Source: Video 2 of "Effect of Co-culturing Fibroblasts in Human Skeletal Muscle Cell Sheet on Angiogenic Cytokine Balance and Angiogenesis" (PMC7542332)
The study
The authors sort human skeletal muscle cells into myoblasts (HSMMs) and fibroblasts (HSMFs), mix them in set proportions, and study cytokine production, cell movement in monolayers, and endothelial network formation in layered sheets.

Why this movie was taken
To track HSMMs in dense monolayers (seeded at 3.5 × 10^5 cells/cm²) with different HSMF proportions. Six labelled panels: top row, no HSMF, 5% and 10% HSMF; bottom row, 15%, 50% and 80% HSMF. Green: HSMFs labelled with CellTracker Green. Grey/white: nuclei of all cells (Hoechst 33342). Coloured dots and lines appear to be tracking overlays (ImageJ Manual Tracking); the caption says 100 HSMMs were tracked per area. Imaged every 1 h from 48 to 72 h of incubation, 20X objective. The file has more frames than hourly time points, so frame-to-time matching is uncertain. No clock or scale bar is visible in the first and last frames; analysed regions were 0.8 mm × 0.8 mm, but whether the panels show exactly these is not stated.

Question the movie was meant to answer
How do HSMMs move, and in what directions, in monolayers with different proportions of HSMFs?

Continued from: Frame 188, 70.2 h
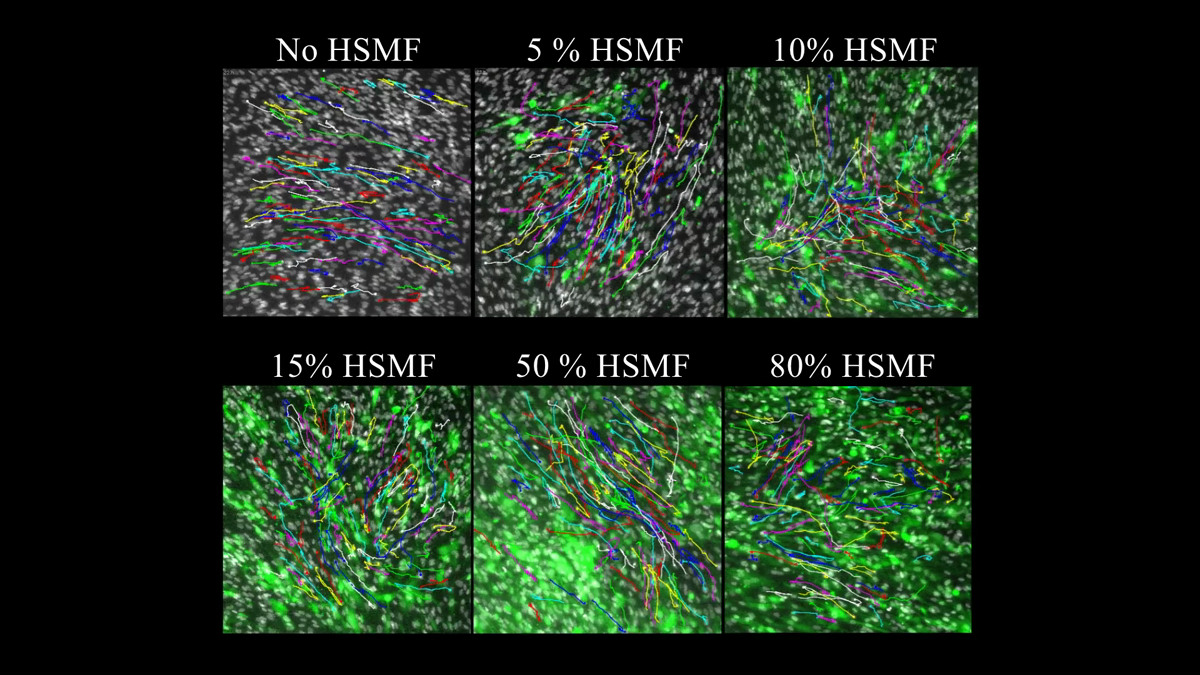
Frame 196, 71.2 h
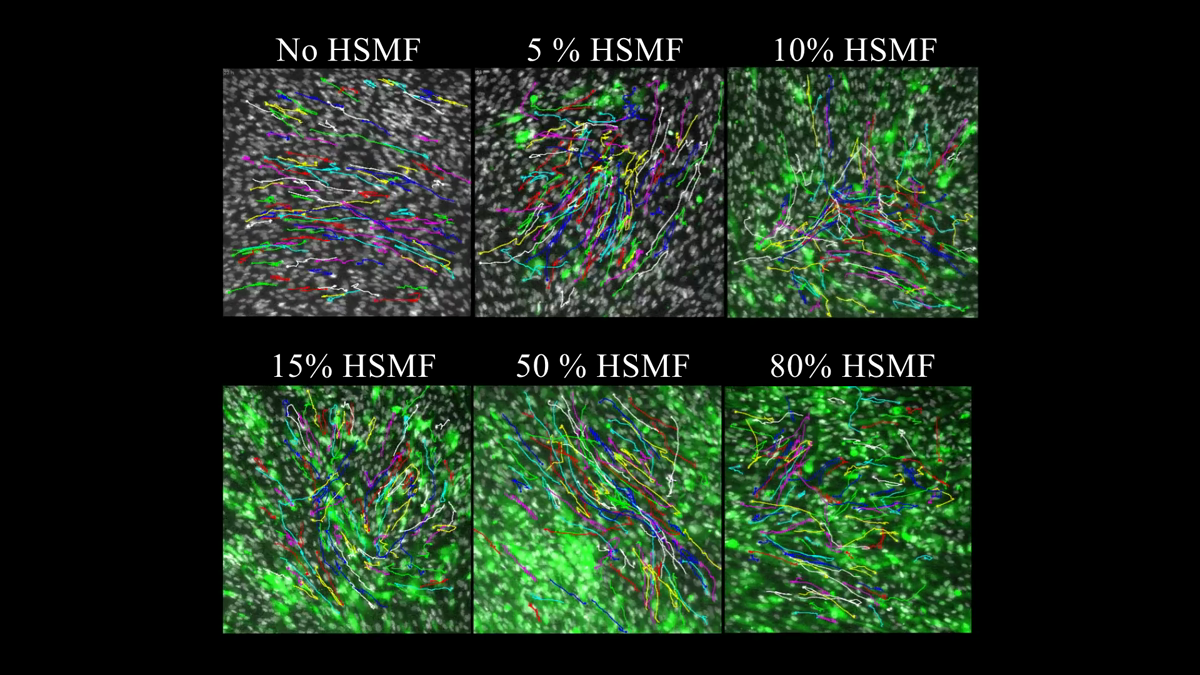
The myoblasts take one more small step, in a single late update, and mostly add short segments along the axes they already had. Nuclei without HSMFs keep the shared shallow slant, while the diagonal at 50% and the shallow lower tracks at 80% also persist, so neighbours still confine travel to local lines.

The HSMFs again shift more visibly. At 15%, labelled cells within the lower bend now look more drawn out, roughly along the curved myoblast tracks. This fits fibroblasts elongating along the same bent axis as their neighbours, although a focus change could exaggerate it. At 5%, the upper group changes outline again.

After about 23 h, nuclei share an axis most uniformly without HSMFs, but those at 80% are almost as well aligned, followed by 50%, with 10% the least ordered. Direction therefore does not simply degrade as HSMFs increase. The ranking was the same at 48 h, so with one field per mixture, starting alignment could explain much of the difference.

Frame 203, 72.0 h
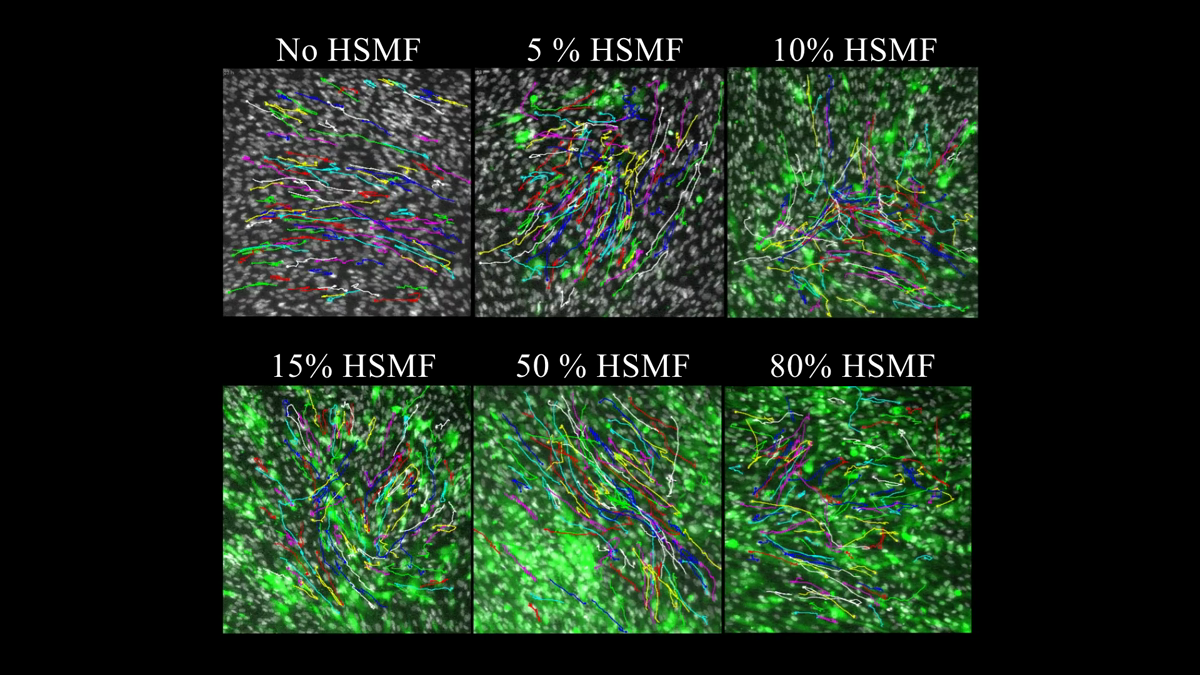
The layers show no resolvable change: tracks, nuclei and labelled HSMFs keep their positions, most likely because the final hourly image is being held, so this is not evidence that the cells have stopped.

The finished paths suggest that myoblasts mostly slide along local axes, with HSMF-free cells sharing one shallow slant, 50% a long diagonal, and 10%, 15% and 80% several or bending axes. The agreement between paths and nuclei is closest without HSMFs. At 80%, paths scatter more than the nuclei do: most nuclei share a shallow axis, yet an oblique bundle crosses it. Many tracks there also look shorter than along the 50% diagonal, perhaps because fibroblast neighbours or repeated reversals limit net travel; one field cannot separate these.

Below the 50% diagonal, one marked myoblast ends close to where it began, while another whose path came in from beside the diagonal ends at the same spot. Motile and confined cells can therefore be immediate neighbours, so local surroundings alone probably do not decide which cells travel. Differences in each cell's own polarity may matter too.

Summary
Myoblasts in these packed layers move mainly by slipping lengthwise past aligned neighbours, which probably set the line of travel but not which way a cell goes along it. At 48 h nuclei already crowd every mixture, and their number stays about constant. By 54.4 h some myoblasts have moved several nuclear lengths while others remain nearly in place. Through 61.3 and 66.3 h most extend existing paths, but some loop, coil or reverse, spending motility without gaining distance. The longest clear paths suggest roughly 10–20 µm per hour on average, with bursts near 30, if each panel is 0.8 mm wide.

HSMFs also move and change outline. At 10%, a slanting band of labelled cells had broken up by 53.1 h, and labelled signal held another site from about 50 to 60 h, then left. The broad patch at 50% persists to 72 h. Local nuclear axes outlast these fibroblast changes. The last update comes near 71 h, so the still ending does not mean the cells stopped.

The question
The movie answers this partly. Without HSMFs myoblasts share one shallow slant, closely matching their nuclei. At 5% steep central paths lie below nearly crosswise ones, at 10% several axes cross near the centre, and at 15% paths form a fan joined by curves. At 50% they follow a long diagonal. At 80% shallow and curved paths coexist with an oblique bundle that crosses the shallow axis of most nuclei. Directional order therefore does not fall steadily with HSMF share: nuclei are best aligned at 0%, then 80% and 50%, and least at 10%. That ranking was the same at 48 h, so one field per mixture cannot separate HSMF effects from starting alignment. The paper's companion movie of a 2% HSMF layer hints at a local effect, with one shared axis in an HSMF-free area and more varied paths around HSMFs. I measured no average speeds.

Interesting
First, a myoblast without HSMFs turned at about 55 h, circled locally until about 61 h, then left along the shared slant, back past its start (hairpin, 66.3–68.8 h). It may have swapped front and rear, so neighbours may fix axis but not polarity, and confinement can be temporary. I am confident of the reversal, less so of its cause. Imaging every few minutes with a polarity reporter would test it.

Second, axes converge at 10% and bend into a cup at 15% (72.0 h), possibly around topological defects, which are known between aligned domains in C2C12 myoblast layers [PMC10019763]. The bends are clear; the defects are a guess. Mapping nuclear orientation over many replicate fields, including HSMF-free ones, would show whether HSMFs make them commoner.

Third, labelled HSMF patches at 10–15% become smaller and more numerous by 72 h (about 28 to 53 at 10%), but not rounder. Groups of fibroblasts may disperse along their neighbours, or cells may shorten, though uneven dye, focus or light damage could look similar; my confidence is low. A membrane reporter, cells imaged only at the endpoints, and HSMF-only layers would separate these.

